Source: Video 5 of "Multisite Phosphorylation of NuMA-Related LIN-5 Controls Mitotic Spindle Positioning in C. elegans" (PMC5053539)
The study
LIN-5 (related to mammalian NuMA) belongs to a cortical complex with Gα and GPR-1/2 that anchors dynein, which pulls on microtubules to position the mitotic spindle. The authors change residues of LIN-5 that are phosphorylated in vivo, using CRISPR/Cas9, and test what each change does to these pulling forces.

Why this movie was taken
It is a representative spindle-severing experiment in a one-cell embryo in which serines 659 and 662 of endogenous LIN-5 are replaced by alanine, which cannot be phosphorylated. Control and other mutant embryos were filmed the same way. GFP-β-tubulin (shown in grey) marks microtubules. The spindle midzone is cut with a pulsed 355 nm UV laser at anaphase onset, and the two spindle poles are then tracked to measure their peak velocities. Single panel, spinning disk confocal, 100x objective, 25°C, one frame every 0.5 s, 108 frames (about 54 s). Anterior is to the left. There is no scale bar or printed clock, and the frame of the cut is not marked.

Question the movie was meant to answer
How do the anterior and posterior spindle poles behave after the midzone is cut in this mutant, and how fast does each move?

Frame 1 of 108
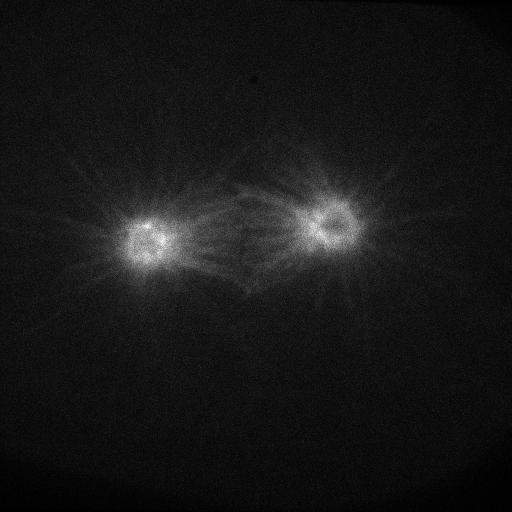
The one-cell embryo holds a complete bipolar spindle at metaphase or the very start of anaphase. GFP-β-tubulin shows two centrosomes still joined by half-spindles, whose fibres converge on a thin, tubulin-poor band at the equator. That band is probably the unlabelled chromosomes, in which case they have not yet separated widely.

Each centrosome also nucleates an aster, and individual astral microtubules run outward, some far toward the anterior and posterior cortex. The posterior centrosome appears as a tubulin ring around a dim core, the pericentriolar material from which microtubules grow. The anterior one looks more filled, perhaps only because it sits at a different focal depth. The spindle is slightly tilted from the long axis.

In wild-type embryos, Gα, GPR-1/2 and LIN-5 anchor dynein at the cortex. Dynein holds shrinking astral microtubule ends and pulls, more strongly from the posterior, which shifts the spindle posteriorly and makes division unequal. The spindle's own linkage masks these forces, because each pole is tethered to the other. Cutting the midzone removes that tether, so each pole's peak speed reports the net pull on its aster. Here the test is whether LIN-5 that cannot be phosphorylated at serines 659 and 662 still supports strong, asymmetric pulling. No severing is evident yet.

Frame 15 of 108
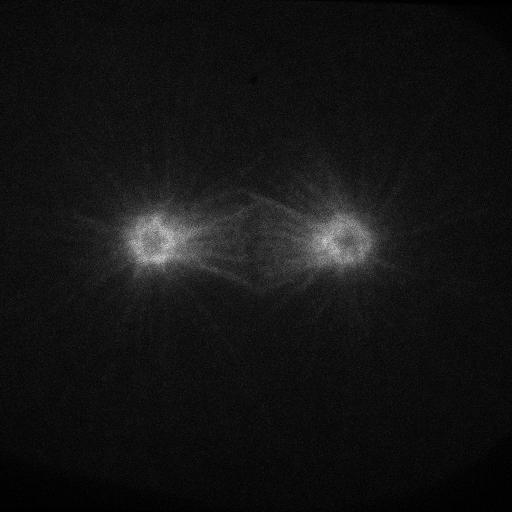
The spindle is still intact and moves as one tethered body. Over about 7 s the posterior centrosome travels roughly a tenth of a spindle length, partly toward the posterior but mostly sideways, which removes most of the initial tilt. The anterior centrosome and the equator drift slightly the same way, and the poles separate by only a few percent. The half-spindles still meet at the tubulin-poor band, so chromosome separation is not evident and nothing has been cut.

Cortical dynein pulling on astral microtubules is the likely driver: an imbalance across the posterior aster would swing that pole, and a net posterior pull would shift the spindle. This suggests the mutant LIN-5 still supports some force, though the swing could be alignment or the start of rocking, and linked poles cannot show how strongly each is pulled.

The anterior centrosome now also shows a dim core inside its tubulin ring, supporting focal depth as the reason it first looked filled.

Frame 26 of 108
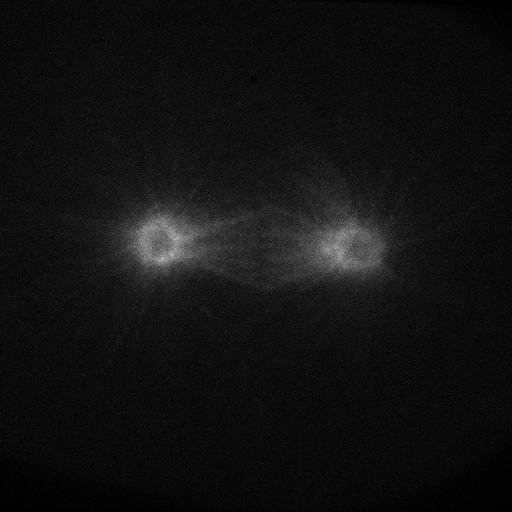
The spindle now shifts as a unit toward the posterior. This is the displacement that, in wild-type embryos, comes from stronger cortical dynein pulling on the posterior aster. Both poles and the equator begin to move about 2 s into the interval. By its end, after 5.5 s, the posterior centrosome has moved about 5% of a spindle length posteriorly and the anterior one nearly 4%, so the spindle lengthens by only 1 to 2%. The anterior pole follows even though its own cortical pull would oppose this, as expected if the half-spindles still tether the poles. The embryo's outline stays in place through nearly all of this, so the spindle is moving within the cell.

The posterior centrosome also moves slightly sideways, so a small tilt returns, perhaps early rocking. Net posterior pulling therefore probably persists without phosphorylation at S659 and S662, though its strength remains unmeasured.

The tubulin-poor equatorial band stays narrow until it blurs at the very end. The asters soften in the same frame, mainly along the embryo's long axis, so movement during that exposure is a likelier cause than severing or chromosome separation.

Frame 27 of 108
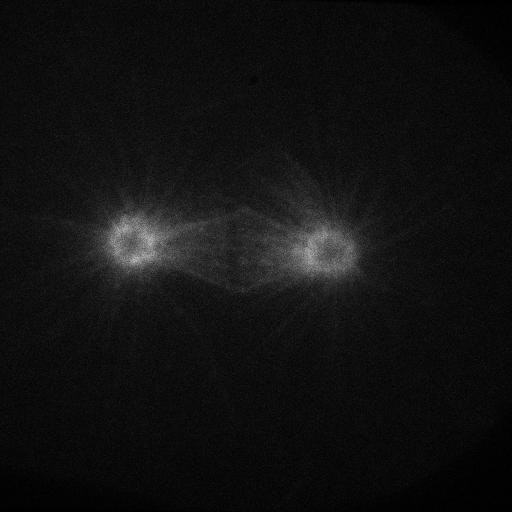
The spindle remains one intact, tethered structure, and its abrupt shift toward the anterior is the whole embryo being moved, perhaps repositioned to aim the laser. Both centrosomes and the equator move together by about 14% of a spindle length in 0.5 s, with almost no change in pole separation. If this spindle is a typical 12 to 14 µm, that is about 4 µm/s, well above the roughly 1 µm/s reached by severed poles in other work. The faint cytoplasmic outline beyond the posterior aster shifts by a similar amount, so this jump should not be read as dynein pulling and must be excluded from pole speeds.

Microtubules of the two half-spindles look sharper and again converge on a narrow tubulin-poor band, so neither severing nor chromosome separation caused the blur in the previous frame. The slower posterior drift before the jump differs: the outline stayed still while the spindle moved, so it remains a candidate readout of cortical force.

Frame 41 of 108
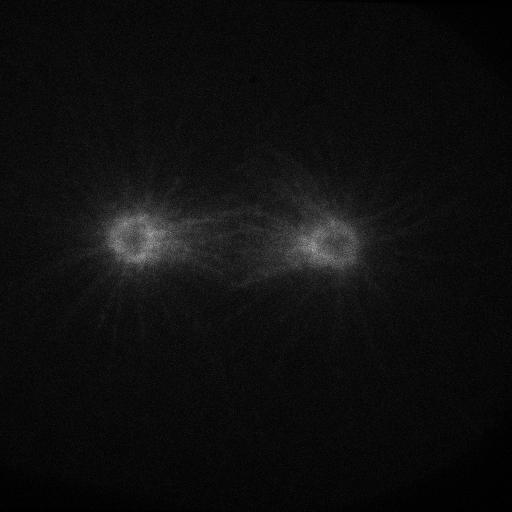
The spindle holds its length for about 7 s, so the poles are probably still tethered and the midzone has not been effectively cut. Pole separation grows by only about 2%. The posterior centrosome slides sideways by roughly 4% of a spindle length, and slightly posteriorly, while the anterior one barely moves; this removes most of the small tilt. Such a gentle swing fits a modest imbalance of cortical pulling across the posterior aster, perhaps weak rocking, but again cannot measure each pole's net force.

Spindle microtubules do change: the half-spindles become fainter, the equatorial band loses definition, and by the end the outer bundle on one side of the anterior half-spindle is hard to follow to the equator. Because the asters dim as well, photobleaching or defocus probably contributes. Early anaphase remodelling or partial laser damage is possible, but neither chromosome separation nor pole recoil is evident. Astral microtubules still radiate from both centrosomes, so cortical dynein should still have microtubules to engage.

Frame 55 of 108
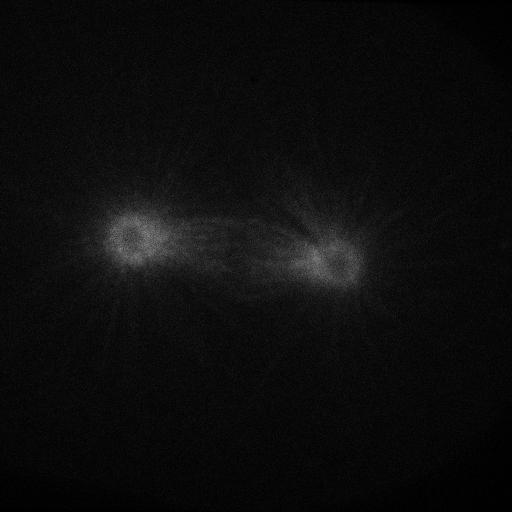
The spindle is probably entering anaphase: the posterior aster starts to swing as the tubulin-poor zone at the equator begins to widen. That zone, probably the unlabelled chromosomes, holds about 8% of the spindle length for the first 2 to 3 s, then broadens to about 11%, as expected if sister chromatids are starting to part. Two separate chromosome sets are not resolved, and some defocus could add to the broadening.

The posterior centrosome barely moves for the first 3 to 4 s, then accelerates, ending about 10% of a spindle length off, nearly all sideways, while the anterior centrosome stays almost still. Spindle tilt rises from about 1° to 7°. Because the anterior pole stays in place, whole-embryo movement cannot explain this. A transverse imbalance of cortical dynein pulling on posterior astral microtubules is the likely cause. In wild-type embryos rocking starts at anaphase onset and is clearest in the posterior centrosome [PMC5071606], so the mutant LIN-5 probably still supports active posterior pulling at the normal stage.

Pole separation grows by only about 3%. Microtubules still span much of the distance between the poles, and no rapid outward recoil occurs, so the tether is intact and this sideways motion should not be taken as a post-cut peak velocity.

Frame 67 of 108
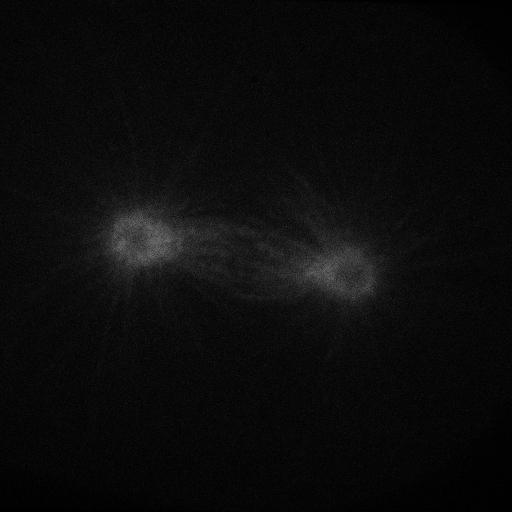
The spindle elongates slowly in early anaphase while its posterior pole keeps being pulled away, and the two poles still look mechanically linked. Over 6 s the posterior centrosome travels about 9% of a spindle length, slightly more posteriorly than sideways. The anterior centrosome drifts about 3%, also posteriorly. Separation therefore grows by nearly 5%, and tilt rises to about 9°. For a spindle of 12 to 14 µm that is elongation of some 0.1 µm/s, gradual and without the sudden recoil of both poles expected after a cut.

The tubulin-poor central zone widens further, to about 13% of the spindle length and nearly twice its metaphase width, with a hint of two darker lines inside it. Chromosome sets have therefore probably begun to separate, though they are unlabelled. Microtubules around this zone appear as bowed strands, several running most of the way between poles, so the spindle has not been severed.

Because the anterior pole trails rather than moving outward, the posterior aster probably experiences the larger net cortical pull, suggesting that dynein-dependent asymmetry persists in this LIN-5 mutant. The embryo's outline shows no matching posterior shift, so the spindle is moving within the cell.

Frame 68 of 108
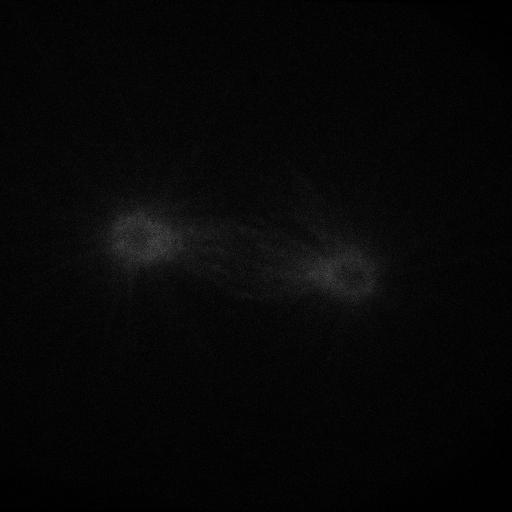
The two poles remain in place and no recoil has begun, so the spindle still behaves as a tethered structure. In 0.5 s each centrosome shifts by no more than 1 to 2% of a spindle length, about the uncertainty of locating these blurred rings, and tilt is unchanged.

GFP-β-tubulin signal drops abruptly in both asters, in the spindle fibres and in the cytoplasm together. Microtubule loss is an unlikely cause: depolymerisation would release tubulin into the cytoplasm rather than dim it too, and a midzone cut would act locally. A brief loss of illumination or exposure is more likely, possibly linked to firing of the UV laser, though this frame cannot establish that.

Faint strands still appear to cross part of the region between the poles, but the dimness prevents judging whether the midzone is intact. If cutting has just started, the test is whether both poles now accelerate outward, and whether the posterior one does so faster.

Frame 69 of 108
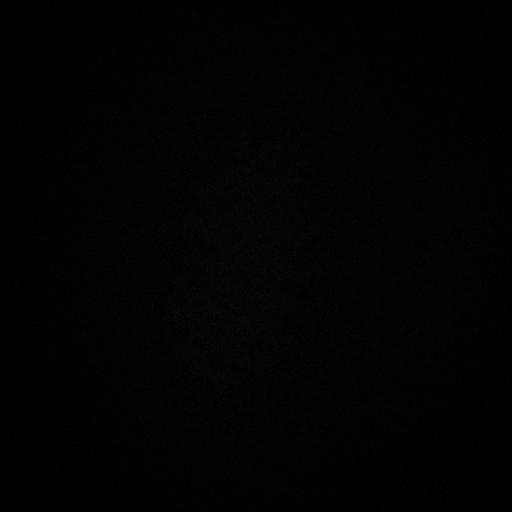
The spindle cannot be followed at this moment, so neither pole's behaviour is known. GFP-β-tubulin signal vanishes from both asters, the spindle fibres and the cytoplasm within 0.5 s. Even with brightening, only a diffuse, noisy glow remains, with no centrosome rings or fibres. Microtubules could not have caused this: if they depolymerised, tubulin would stay in the cytoplasm and still fluoresce. The fluorescence excitation or detection is probably blocked, which strengthens the earlier reading that the previous frame's dimming was a partial loss of illumination.

The pulsed UV laser is probably cutting the midzone during this gap, since pole separation had only just begun to look like anaphase elongation, but the cut itself is not visible. If the tether is being broken, cortical dynein would start pulling the asters apart unseen. In other severing work poles move fastest within the first seconds, so a long gap could hide part of the peak. Pole positions when signal returns, compared with those just before, will be the test.

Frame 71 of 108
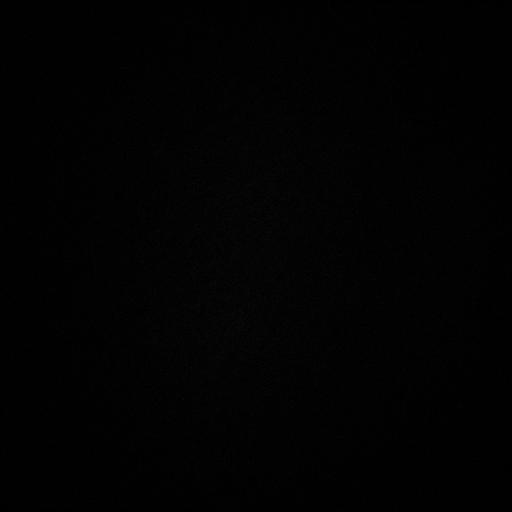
The spindle stays unreadable for another second, so whether its poles are still tethered is unknown. Neither centrosome ring nor any microtubule can be made out, and the faint, broad GFP-β-tubulin glow differs between the two moments only by noise, so its texture should not be read as moving asters. The glow does persist over the embryo, as expected if tubulin remains there and the excitation or detection is blocked.

The blackout now lasts at least about 1.5 s from the first dimming. That would suit a series of UV pulses across the midzone better than a single dropped exposure, though the cut is still inferred. If the tether has already broken, cortical dynein could be pulling the asters apart now: at the roughly 1 µm/s seen for severed poles in other work, a pole could move 1 µm or more unseen. Any peak speed measured later may therefore miss the earliest recoil.

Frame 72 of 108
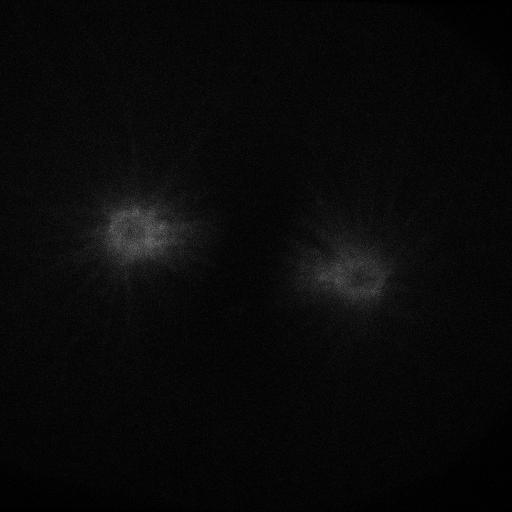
The midzone has very probably been cut, and recoil is already under way. As GFP-β-tubulin signal returns, both centrosome rings reappear with short, inward-facing remnants of the half-spindles. No microtubule strand can be followed across the broad gap between them, although strands ran most of the way between the poles before the blackout. Pole separation is already about 8% larger than just before the gap, and each centrosome has moved roughly 4 to 5% of a spindle length. The anterior one, which had been trailing posteriorly, now moves outward, as expected once it no longer has to follow the posterior pole.

The cytoplasm beside the gap is also dimmer than cytoplasm farther from it, so the UV laser bleached GFP there too. A few surviving microtubules could be hidden, but the reversal of the anterior pole argues that the tether has gone.

Astral microtubules still radiate from both centrosomes, so the cut spared the structures that dynein, anchored through LIN-5, is thought to pull on. The tilt is now nearly 12°, up from 10°. Averaged over the roughly 2 s gap, each pole moved at only about 0.3 to 0.4 µm/s for a starting spindle of 12 to 14 µm, but the moment of release is unknown, so this is not a peak speed.

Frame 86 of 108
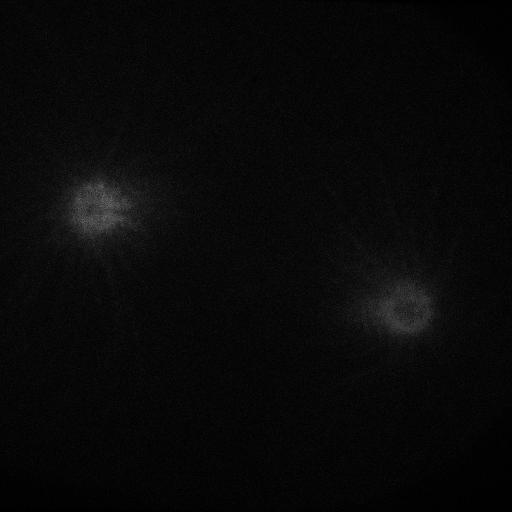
The two asters are pulled apart as separate bodies, which settles that the cut released the tether. Pole separation grows by just over 40% in 7 s, against nearly 5% in the 6 s before the blackout, too abrupt a change for ordinary anaphase elongation. The anterior centrosome keeps travelling anteriorly, so its aster bears its own outward pull.

The two poles peak at different times. The posterior centrosome is fastest in the first 2 to 3 s and slows after about 4 s; the anterior one starts slower, speeds up, and overtakes it at about 4 to 6 s. Overall the posterior one travels about 25% farther. For a starting spindle of 12 to 14 µm, averages are near 0.5 to 0.6 µm/s posterior and 0.4 to 0.5 anterior, and the fastest 2 s stretches reach about 0.7 to 0.8 posterior and 0.5 to 0.6 anterior. The poles are still accelerating apart in the first second, so the onset is probably captured, though a brief hidden peak cannot be excluded. LIN-5 lacking phosphorylation at S659 and S662 therefore still supports substantial, initially posterior-biased pulling, presumably through cortical dynein.

Both paths also diverge sideways, raising tilt to about 18°. The inward half-spindle remnants shrink, probably through depolymerisation of severed microtubules, though bleaching or defocus could contribute.

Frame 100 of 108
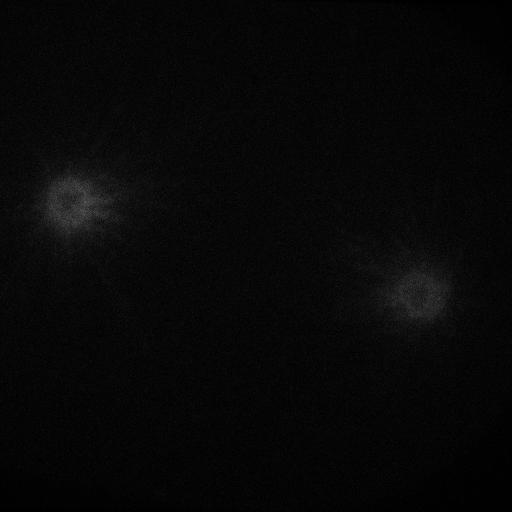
The severed asters are coming to the end of their recoil, as net outward pulling fades or is increasingly balanced. Pole separation grows by only about 10% in 7 s, against just over 40% in the previous 7 s, and most of this comes in the first half. The anterior centrosome now has the larger net displacement (roughly 0.25 versus 0.2 µm/s for a starting spindle of 12 to 14 µm), so the two poles finish at different times. The posterior pole, faster at first, has slowed first, which leaves the early posterior-biased pull intact as a reading of this LIN-5 mutant.

The posterior aster nearly stops moving posteriorly after about 4 s and drifts sideways, reversing its earlier direction and cutting tilt to about 15°. This suggests a changed transverse balance of cortical dynein, perhaps a weak rocking return. The posterior centrosome stops while its centre is still at least about half a starting spindle length from the posterior tip of the cell, so it has not simply run into the cortex there; shorter distances to the sides could redirect the pull.

Short inward-facing microtubules persist at the anterior centrosome, so the remnants have not fully depolymerised; no rebuilt link between the poles is evident.

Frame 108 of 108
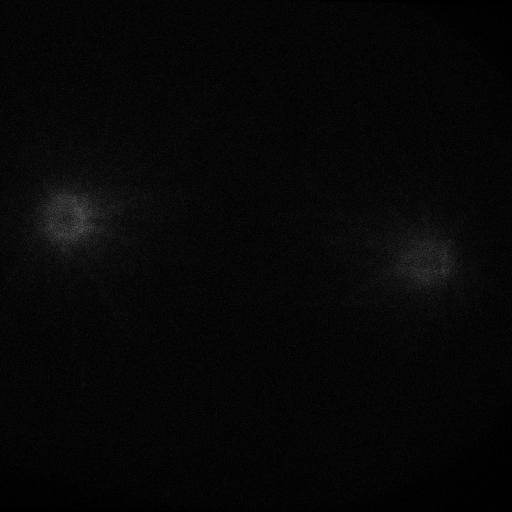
Outward recoil has essentially ended, and the asters' motion is now mostly transverse. Over 4 s pole separation grows by only about 1%, while the two centrosomes move steadily in opposite sideways directions, the posterior about twice as far, halving tilt from 15° to about 7°. Opposed motion rules out simple embryo drift. With no visible link rebuilt, each aster is probably swung by its own transverse cortical imbalance, perhaps a rocking return or recentring. For a starting spindle of 12 to 14 µm, the posterior pole moves sideways at about 0.6 µm/s, similar to its mean speed during recoil, and is still speeding up. The cortex therefore probably still pulls actively even though axial forces are balanced.

The posterior tubulin ring becomes dimmer and less distinct. It stays slightly elongated toward the midzone, where remnant microtubules attach, and shows no progressive flattening along the pulling axis, so the deformation of pericentriolar material that precedes its disassembly in wild type [PMC5829501] is not evident yet.

Overall, non-phosphorylatable S659/S662 LIN-5 supports strong recoil of both poles, initially faster at the posterior. Comparison with control needs the other embryos.

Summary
Cortical dynein, anchored through Gα, GPR-1/2 and LIN-5, is thought to pull on astral microtubules, while the spindle links its two poles and masks the pull on each. For about 33 s the S659A/S662A embryo keeps this link. The spindle drifts posteriorly within the cell from about 9 to 12 s; a whole-embryo jump at 13 s is repositioning. From about 23 s the tubulin-poor equator widens, probably as chromosomes begin to separate, and the posterior aster swings sideways around a nearly still anterior pole, as in wild-type anaphase rocking.

The signal is lost from about 34 to 35 s, probably during the UV cut. At 35.5 s microtubules no longer cross the midzone and the poles are already 8% farther apart. The asters then recoil in opposite directions, and pole separation grows by just over 40% by 42.5 s, faster at the posterior at first. Recoil slows by 49.5 s, with the poles about 70% farther apart than before the blackout. During the last 4 s they move mostly sideways, so axial forces are probably balanced while transverse pulling continues.

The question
The movie answers this in large part. After the cut both poles move outward, and the posterior one travels about 25% farther between frames 72 and 86. The posterior pole is fastest in the first 2 to 3 s after signal returns; the anterior one peaks at about 4 to 6 s. For a starting spindle of 12 to 14 µm, the fastest 2 s stretches are about 0.7 to 0.8 µm/s posterior and 0.5 to 0.6 anterior; averages over 7 s are about 0.5 to 0.6 and 0.4 to 0.5. The lower end is likelier, because the cell is more than 2.7 starting spindles wide and wild-type embryos are about 32.5 µm wide [PMC5071606]. Non-phosphorylatable LIN-5 therefore supports substantial, initially posterior-biased pulling.

Limits remain. Frames 69–71 hide the release itself, although the poles are still accelerating apart when signal returns, and the scale is inferred. In the control embryo filmed the same way, the fastest 2 s stretches were about 25% faster at the posterior and 15% faster at the anterior, and the S659E/S662D embryo was faster still, assuming equal magnification. These are single embryos, perhaps cut at slightly different stages, so they suggest but cannot show that the mutation weakens pulling.

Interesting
First, the poles differ in timing as well as speed. The posterior one is fast and slows early, the anterior one speeds up later and overtakes it, and by frame 108 each has moved about equally far from its position at frame 68. The posterior pole stops at least about half a starting spindle length from the posterior tip, so direct contact with that cortex is not the reason. I am fairly confident of the pattern, less of the cause. Tracking many embryos with a labelled cortex would test it.

Second, the severed asters move sideways in opposite directions at the end, halving the tilt, with the posterior one about as fast as during recoil. Independent transverse pulling or recentring could explain this. The motion is clear, its cause uncertain. GPR-1/2 depletion, or cutting astral microtubules on one side, would help separate these.

Third, the equator starts to widen within about a second of the onset of the posterior swing, before the cut. This suggests that the mutant still switches on stronger pulling at anaphase onset, but confidence is moderate because chromosomes are unlabelled and focus may contribute. Filming labelled histone with tubulin in control and mutant embryos would test it.

